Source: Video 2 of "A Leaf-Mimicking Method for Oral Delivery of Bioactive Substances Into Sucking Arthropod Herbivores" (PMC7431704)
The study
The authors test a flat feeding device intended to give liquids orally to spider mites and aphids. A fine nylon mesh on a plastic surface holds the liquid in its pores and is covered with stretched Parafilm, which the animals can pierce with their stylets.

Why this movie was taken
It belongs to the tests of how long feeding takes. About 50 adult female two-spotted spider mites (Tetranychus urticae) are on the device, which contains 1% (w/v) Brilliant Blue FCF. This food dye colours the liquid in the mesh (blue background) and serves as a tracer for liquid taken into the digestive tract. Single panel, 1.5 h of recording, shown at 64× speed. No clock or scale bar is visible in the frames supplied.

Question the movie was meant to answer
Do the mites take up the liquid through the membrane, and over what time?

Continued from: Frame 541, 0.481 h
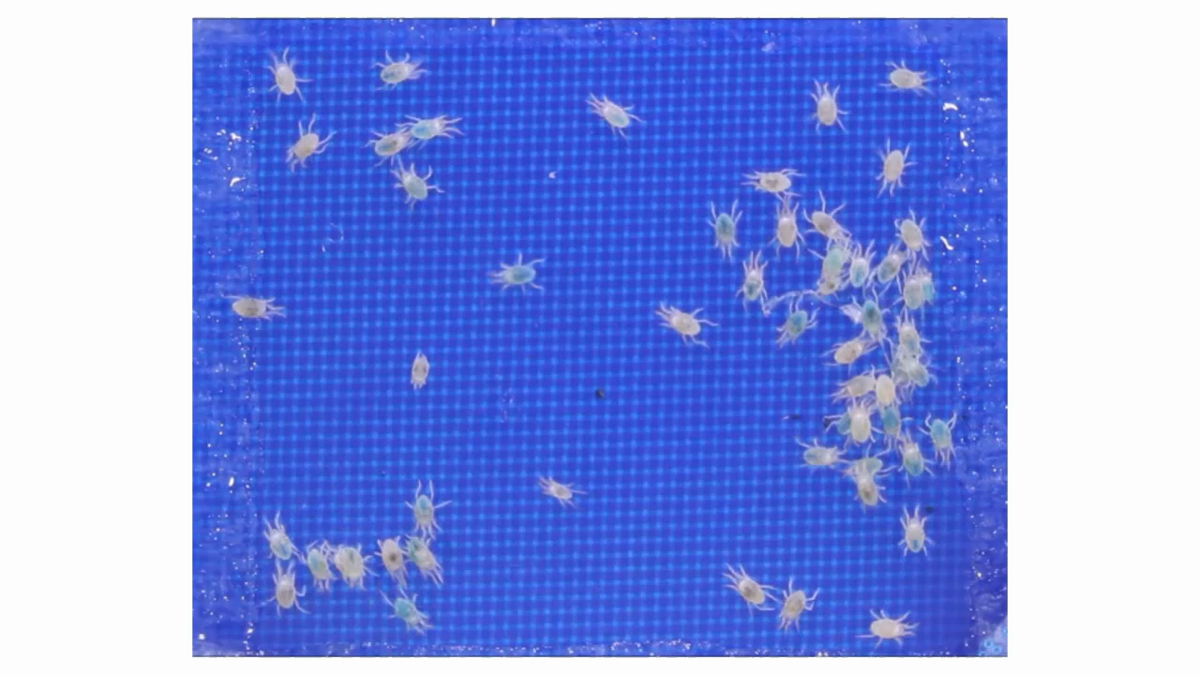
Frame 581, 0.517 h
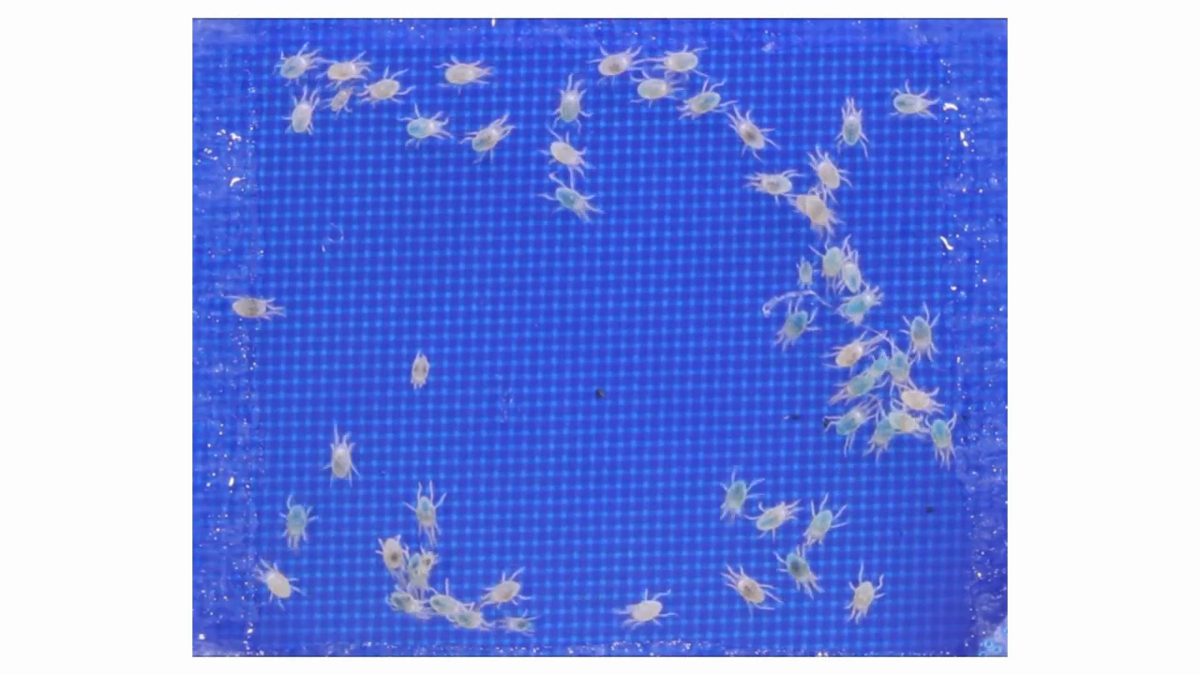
Two settled females show fresh uptake in these two minutes, and about half of the mites now carry dye. One, in the side group, has kept her place without colouring since at least 25.3 minutes. She is still pale at 28.9 minutes and tinted by 29.2, then stays so in the same spot and heading. Walkers cross her in between, but a swap is unlikely. Three and a half minutes of stillness followed by such a quick change fits rest or unsuccessful probing before pumping fills the midgut. The faintly tinted female at the lower end of that group deepens to a clear tint by about 30.1 minutes, which confirms her as a feeder, and has left by 30.5.

The pale female just above them is climbed over and stays put, yet gains no dye, so sharing a site does not ensure swallowing. A tinted female on the inner flank also keeps her place while walkers pass over her, as inserted stylets or rest would allow.

Many others leave the dense side group, and by about 30.6 to 31.0 minutes loose chains of mites stand along the upper edge. These groups therefore look like temporary pauses of walkers rather than fixed feeding sites. Two small tinted mites are again visible at once, supporting more than one presumed male.

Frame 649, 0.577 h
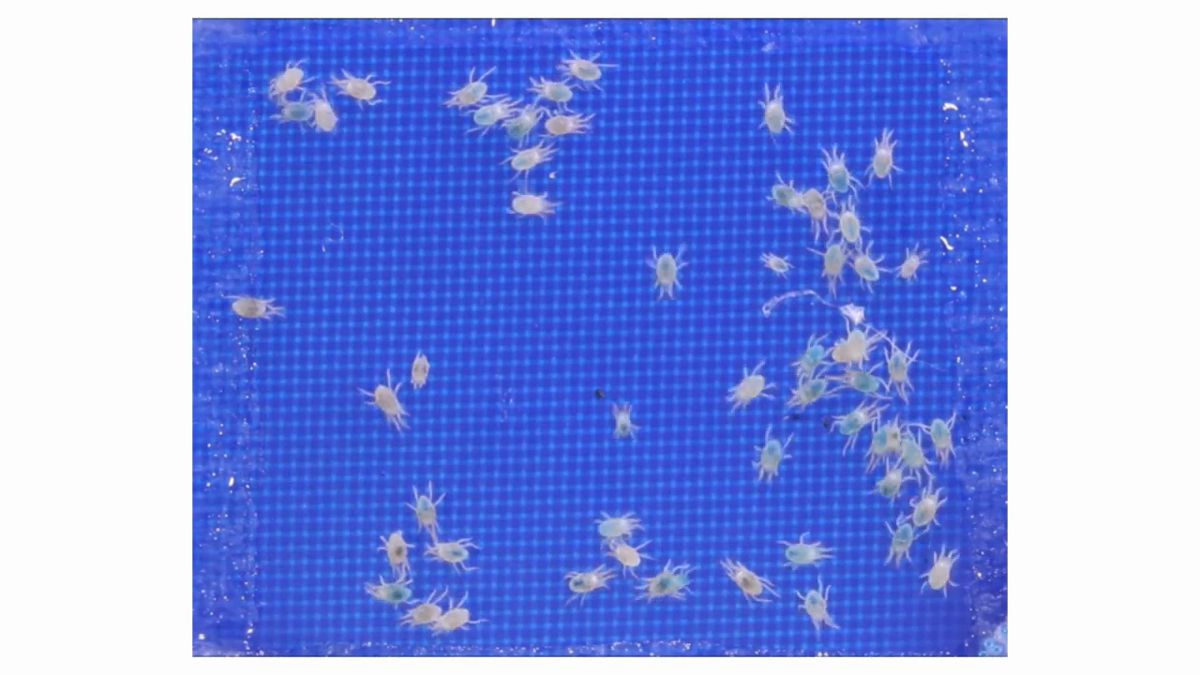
Intake continues in these three and a half minutes: about 30 mites, a little over half, now carry dye. The female in the side group that first coloured near 29 minutes keeps her place and becomes strongly tinted by about 33.7 minutes. Her slow deepening after a quick onset fits continued drinking, with the midgut and caeca still filling. Once a gut is full, a female could keep pumping without looking different, so a steady tint would not prove that drinking has stopped.

A pale female just above her is also climbed over and stays put, yet gains no colour. A strongly tinted female on the inner flank, probably the one anchored earlier, holds her place even when walkers pile over her around 32.8 minutes, as inserted stylets or rest would allow. The solitary pale female at the far side does not shift when walkers gather beside her, so she may be torpid or unwell rather than probing.

Elsewhere, the loose chains along the upper edge contract into small clusters, again temporary. Three small mites besides the motionless one are now visible at once, so there may be at least three males or immatures.

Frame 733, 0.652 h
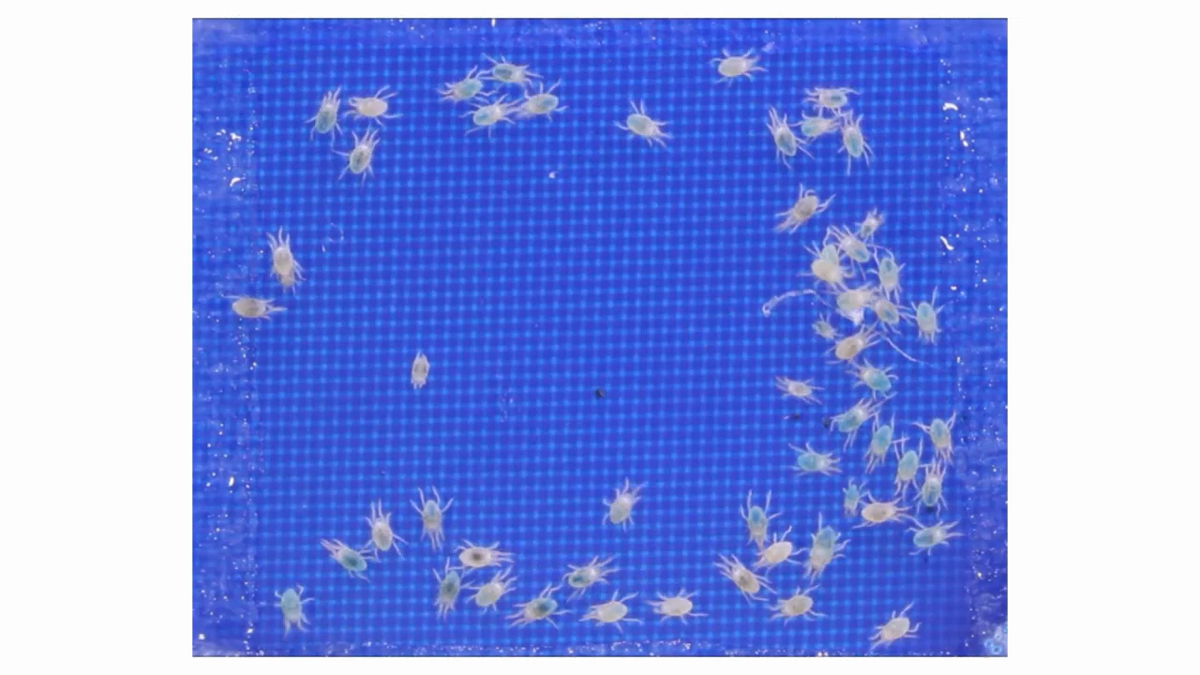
Dye spreads to more mites over these four and a half minutes: roughly 35, nearly two thirds, now show it, although many new carriers hold only a weak tint. Since the walkers cannot be followed one by one, these may be late starters, or earlier sippers in which swallowed dye has become easier to see. The solitary pale female shows no dye under the same conditions, so a general change of image tone is unlikely.

Some tinted mites settle. One in the lower group arrives by about 36.1 minutes and then keeps her place and heading, as would suit a return to drinking. Her tinted neighbour toward the centre of that edge stays put throughout, while a pale female beside that neighbour also stays and does not colour.

Walkers empty the middle and line the margins, perhaps following the edge in search of a way off. Near the solitary female, a small mite joins a pale female at about 37.7 minutes and stays at her rear until about 38.6 while both shift, probably another mating attempt. The female beside the small motionless mite has left by 36.1 minutes, while it stays unchanged.

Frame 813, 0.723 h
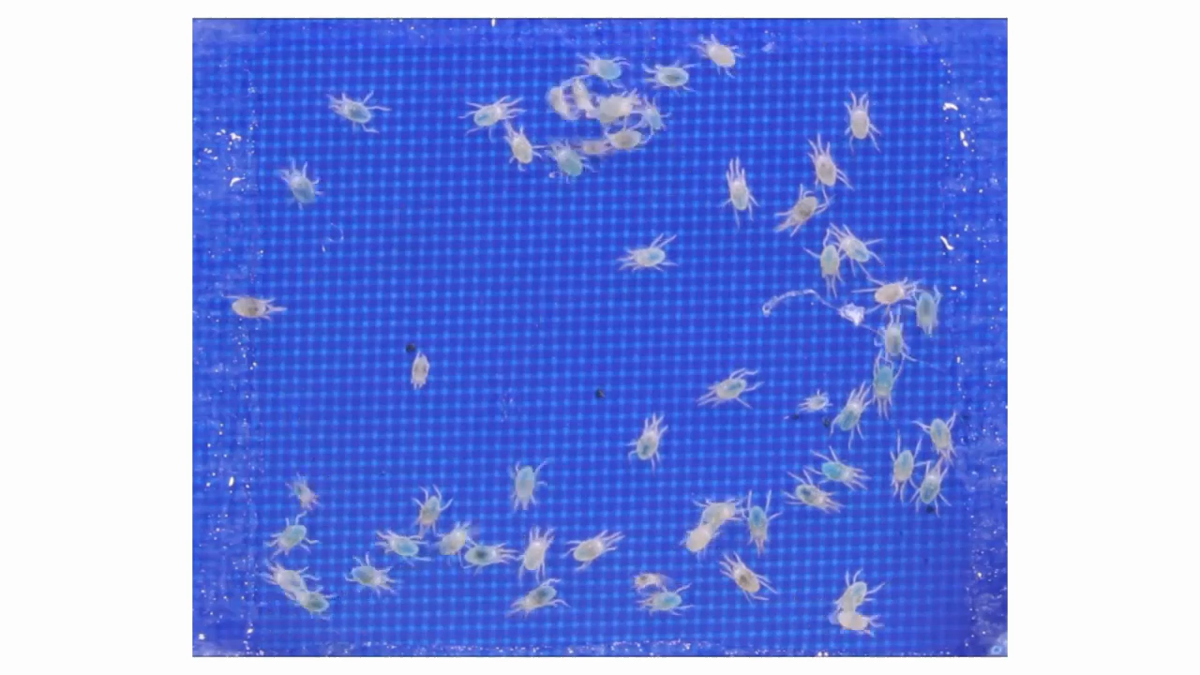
The share of mites with visible dye holds at nearly two thirds, about 35, over these four minutes, while gut contents show another sign of turnover. A tinted mite with a dark gut patch pauses beside the small motionless one from about 40.5 to 40.9 minutes, and by 41.0 minutes a dark pellet lies under where her rear had been and then stays. As with the earlier pellets, she very probably defecated. Its dark tone could be old meal residue, dye-rich waste or both.

Several mites settle. A lightly tinted female stops alone on open mesh by about 40.1 minutes and keeps her heading; her dye lies mainly along the midline. A strongly tinted female settles on the inner flank of the side group by 39.9 minutes beside a tinted neighbour, with dye across most of her back, as a filled midgut and caeca would show. At the upper end of the group a pale female with a dark gut patch stays throughout, even when climbed over near 42.6 minutes, yet remains uncoloured.

Walkers recross the centre, weakening strict edge-following, and a dense knot forms near the upper edge by 43.4 minutes. The solitary pale female still does not move.

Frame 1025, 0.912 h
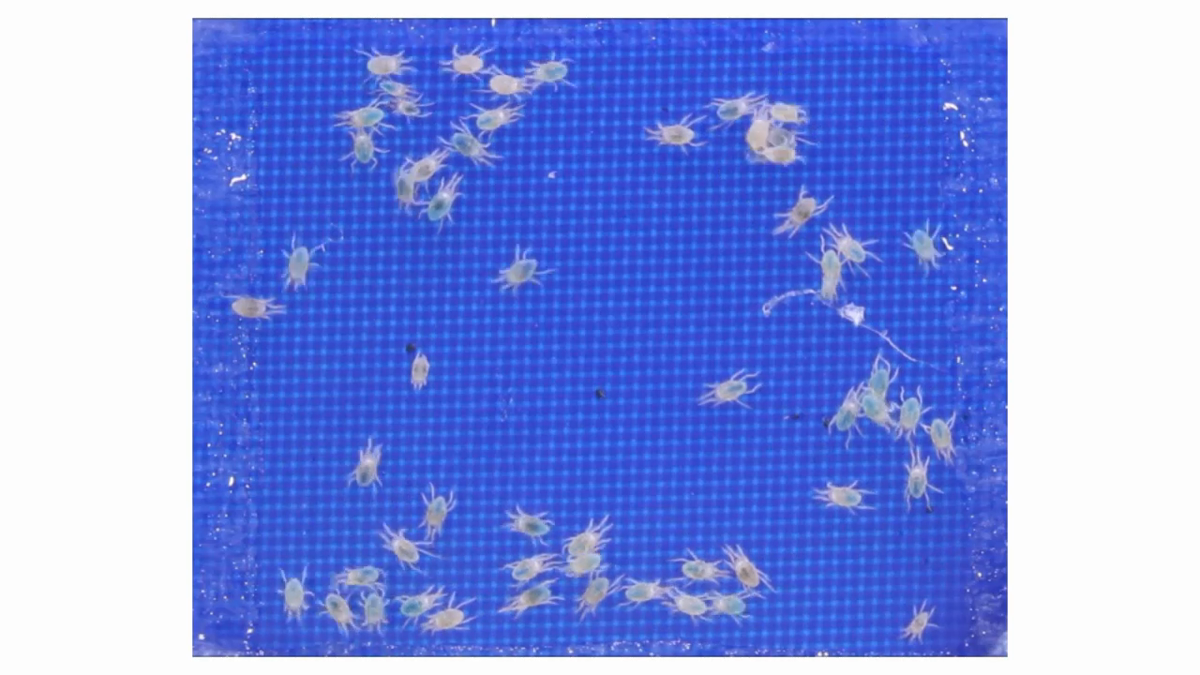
The mites are moving swallowed dye through the gut as more of them come to carry it. Roughly 40, over seven in ten, now show dye, but in many it forms a streak along the midline of a pale back. In an average carrier about half the back is tinted, against two thirds near 16 minutes. The same dye, also called erioglaucine, passes from the caeca into the posterior midgut, which lies along the back between them (PMC6142783), so this is probably dye leaving the caeca and collecting there. That concentration could also make small meals visible, so not every added carrier need be a new drinker.

The female alone on open mesh keeps her place with such a streak, after about 14 minutes there. On the inner flank of the side group, two tinted neighbours stay put, one still broadly tinted. On bean leaves a feeding bout averages about 13 minutes (PMC4961969), so these stays are long enough for feeding, though rest would look similar.

A pale female at the upper end of that group, and another near the lower edge, hold still without colouring. The upper knot breaks up within two minutes and new clusters form near both upper corners. A tinted walker stands by the small motionless mite near 49 to 50 minutes and leaves without eliciting movement.

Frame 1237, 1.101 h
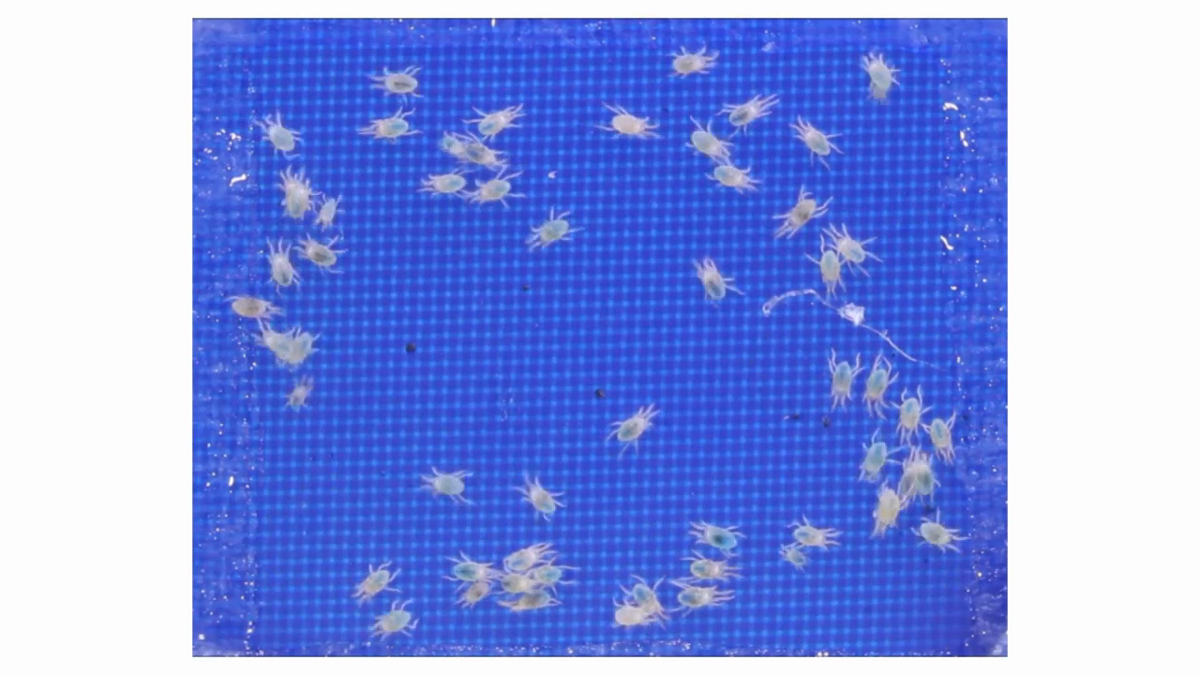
The mites' dye keeps retreating from the sides of the body to the midline, while about three quarters of them, roughly 40, now carry some. The strongly tinted female on the inner flank of the side group shows this in one animal. Without leaving her place she pales along both sides, where the caeca lie, and keeps a central streak. New intake therefore no longer keeps up with loss from her caeca, so she has probably slowed or stopped drinking although she stays put. Her settled neighbour is lost under a pile of walkers from about 60 minutes, and the spot is empty by 65.4.

The small, long-motionless mite is alive. Its rear legs, tucked in until then, begin to spread at about 58.0 to 58.5 minutes, before a tinted mite comes beside it at 59.0, and it walks off by 60.4. Contact therefore did not start the arousal. No cast skin remains, so rest or torpor fits better than a moult.

The female on open mesh leaves between about 60.2 and 60.9 minutes, after other mites press against her, ending a stop of about 20 minutes. The pale female at the upper end of the side group and the solitary pale female stay put uncoloured, the latter even when climbed over near 64 minutes.

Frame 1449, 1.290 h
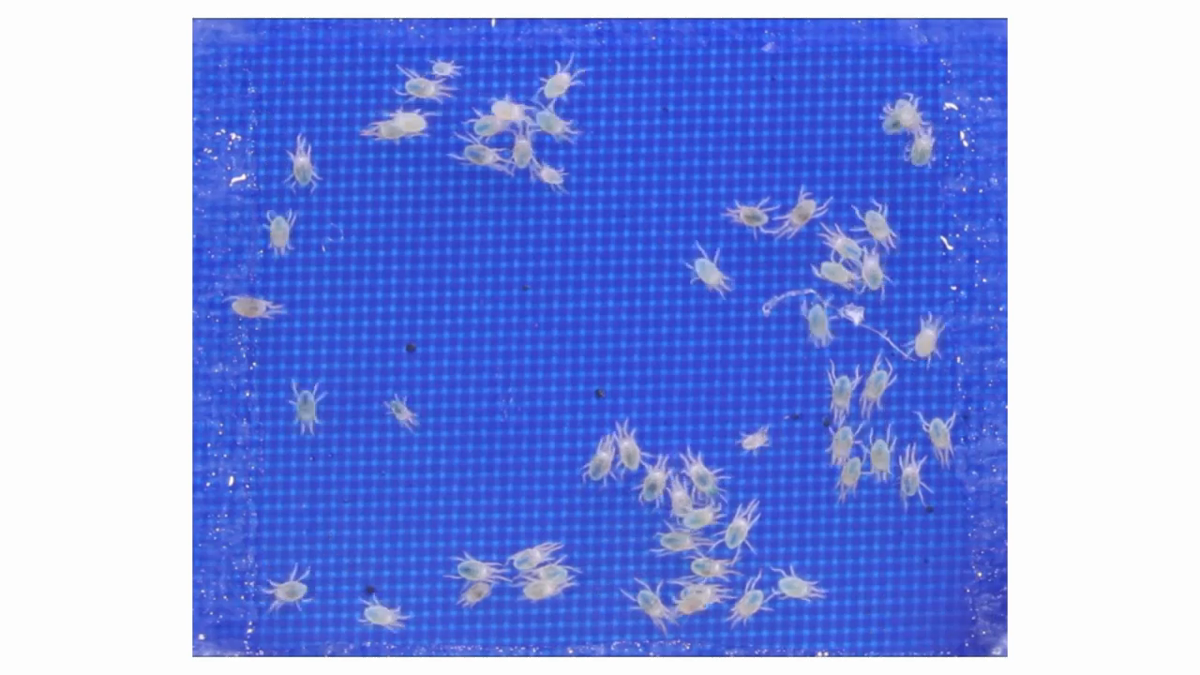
A female empties her gut almost in view. The most strongly coloured female of the lower group, with a dark patch in her gut, leaves it after about 68.6 minutes and can be followed to the open mesh near the lower edge. At 70.3 minutes she still has both patch and strong tint. By 70.5 minutes a dark pellet lies directly behind a mite in the same spot and heading, which lacks the patch and has about half the tint. She has very probably defecated, so voiding can remove dye-coloured contents within about ten seconds.

One pellet cannot explain the change in the rest. Nearly three quarters of the mites still carry dye, yet broadly tinted ones, common earlier, are now almost gone, and a midline streak is typical. The female on the inner flank of the side group, in place since 39.9 minutes, continues the same shift: her sides are now nearly pale. Dye in the caeca has probably moved to the posterior midgut or been lost with fluid waste faster than drinking replaces it. A second tinted mite stands beside her from about 66.8 minutes.

The solitary pale female and the pale one at the upper end of the side group stay uncoloured. Walkers crowd the lower corner until about 71.7 minutes and gather in the upper corner by 75.5, then largely leave.

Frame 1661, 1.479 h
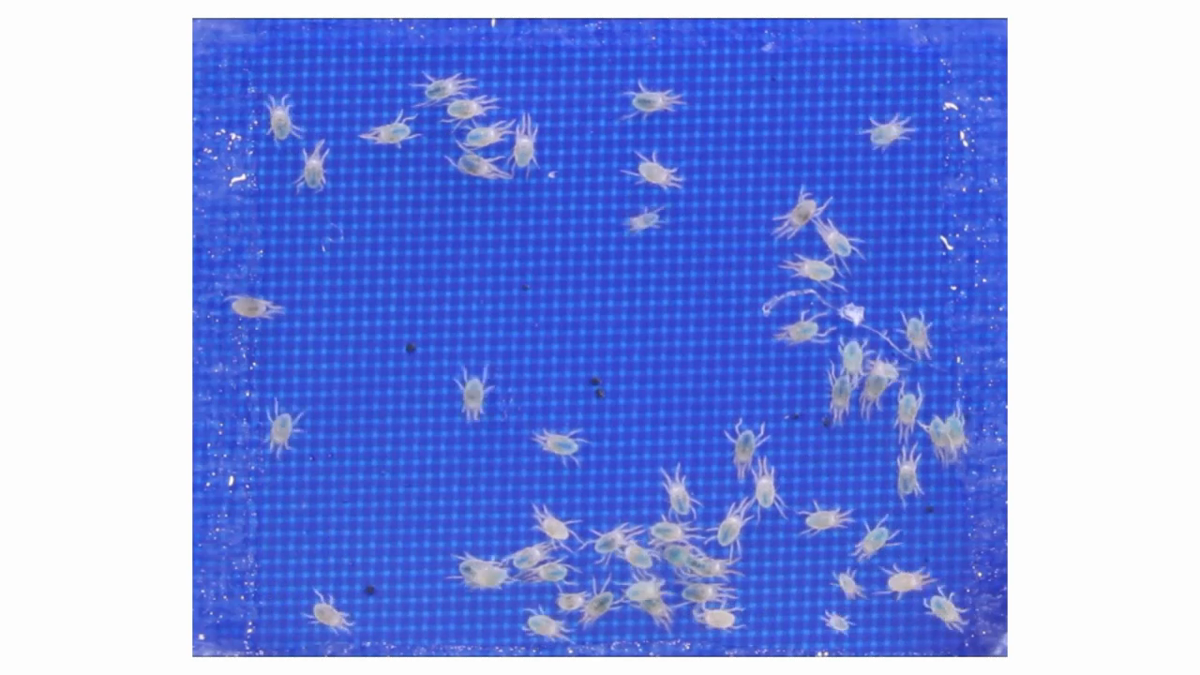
The mites still carry dye but no longer look full: roughly seven in ten, about 40, show it, mostly as a narrow midline streak on a pale back, and almost none are tinted throughout. No pale female can be followed turning tinted. Drinking at the early rate should refill the caeca, so intake has probably slowed across the group, though small sips passing quickly to the posterior midgut would leave little trace in the caeca.

Gut emptying continues. A mite with a dark central patch stops beside the older pellet near the centre at about 80.9 to 81.0 minutes. By 81.2 minutes a second pellet lies at her rear, and a mite without the patch stands just ahead of it, so she very probably defecated.

The female on the inner flank of the side group has now held her place for about 49 minutes, even when climbed over near 82.8. That is far longer than the average leaf-feeding bout, and her sides stay pale, so much of this stay is probably rest or only slow feeding. In the lower group several streaked females also keep their places. The two long-stay pale females remain uncoloured, and walkers regather below.

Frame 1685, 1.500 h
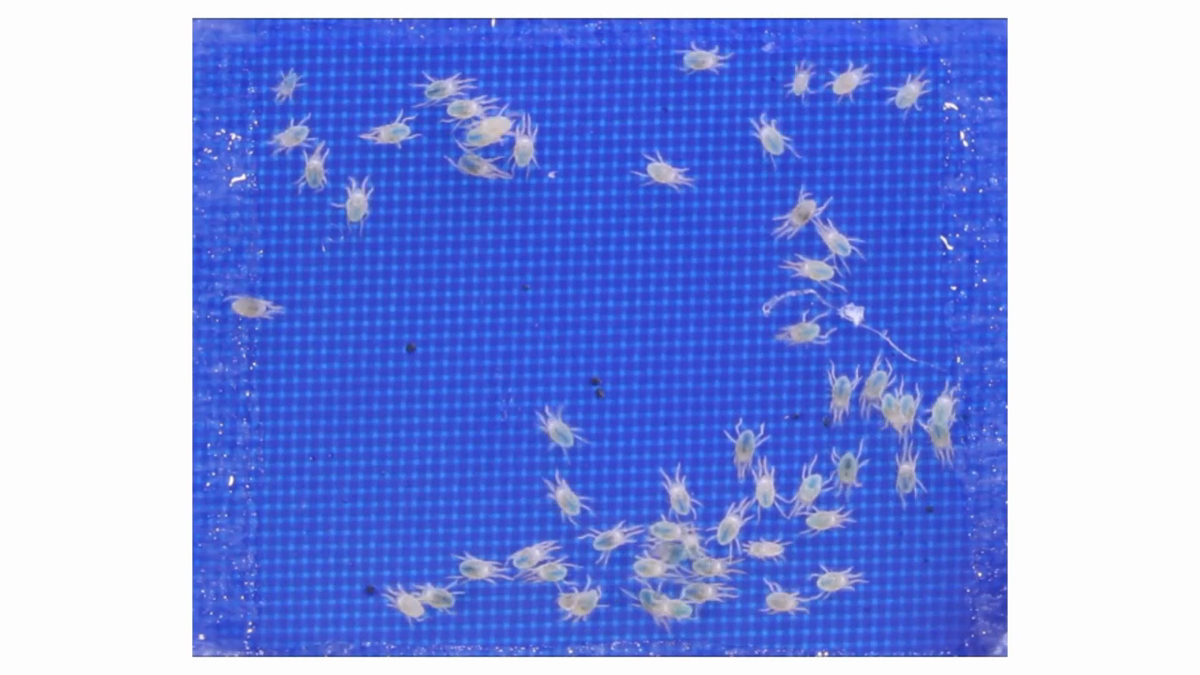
The mites show no detectable change in swallowed dye over this last minute and a quarter. Roughly three quarters still carry it, nearly all as a midline streak, probably in the posterior midgut, and no new pellet is evident. The solitary pale female remains undyed in the same spot, so the streaks are not simply the background showing through.

What changes is where the walkers are. Several pass through the upper side group near 89.6 minutes, and mites stand along the upper edge by 90.0, while settled females keep their places and headings. Inserted stylets would anchor a female this way, but so would rest, and the pale sides of the long-stay female on the inner flank favour rest or slow feeding.

Two smaller mites come into contact at about 89.8 minutes. If both are males this could be rivalry, known in this species (PMC3742417), but their sex is uncertain.

The movie thus shows uptake within minutes and later passage of the dye along the gut, but not whether the still-coloured females are drinking at the end.

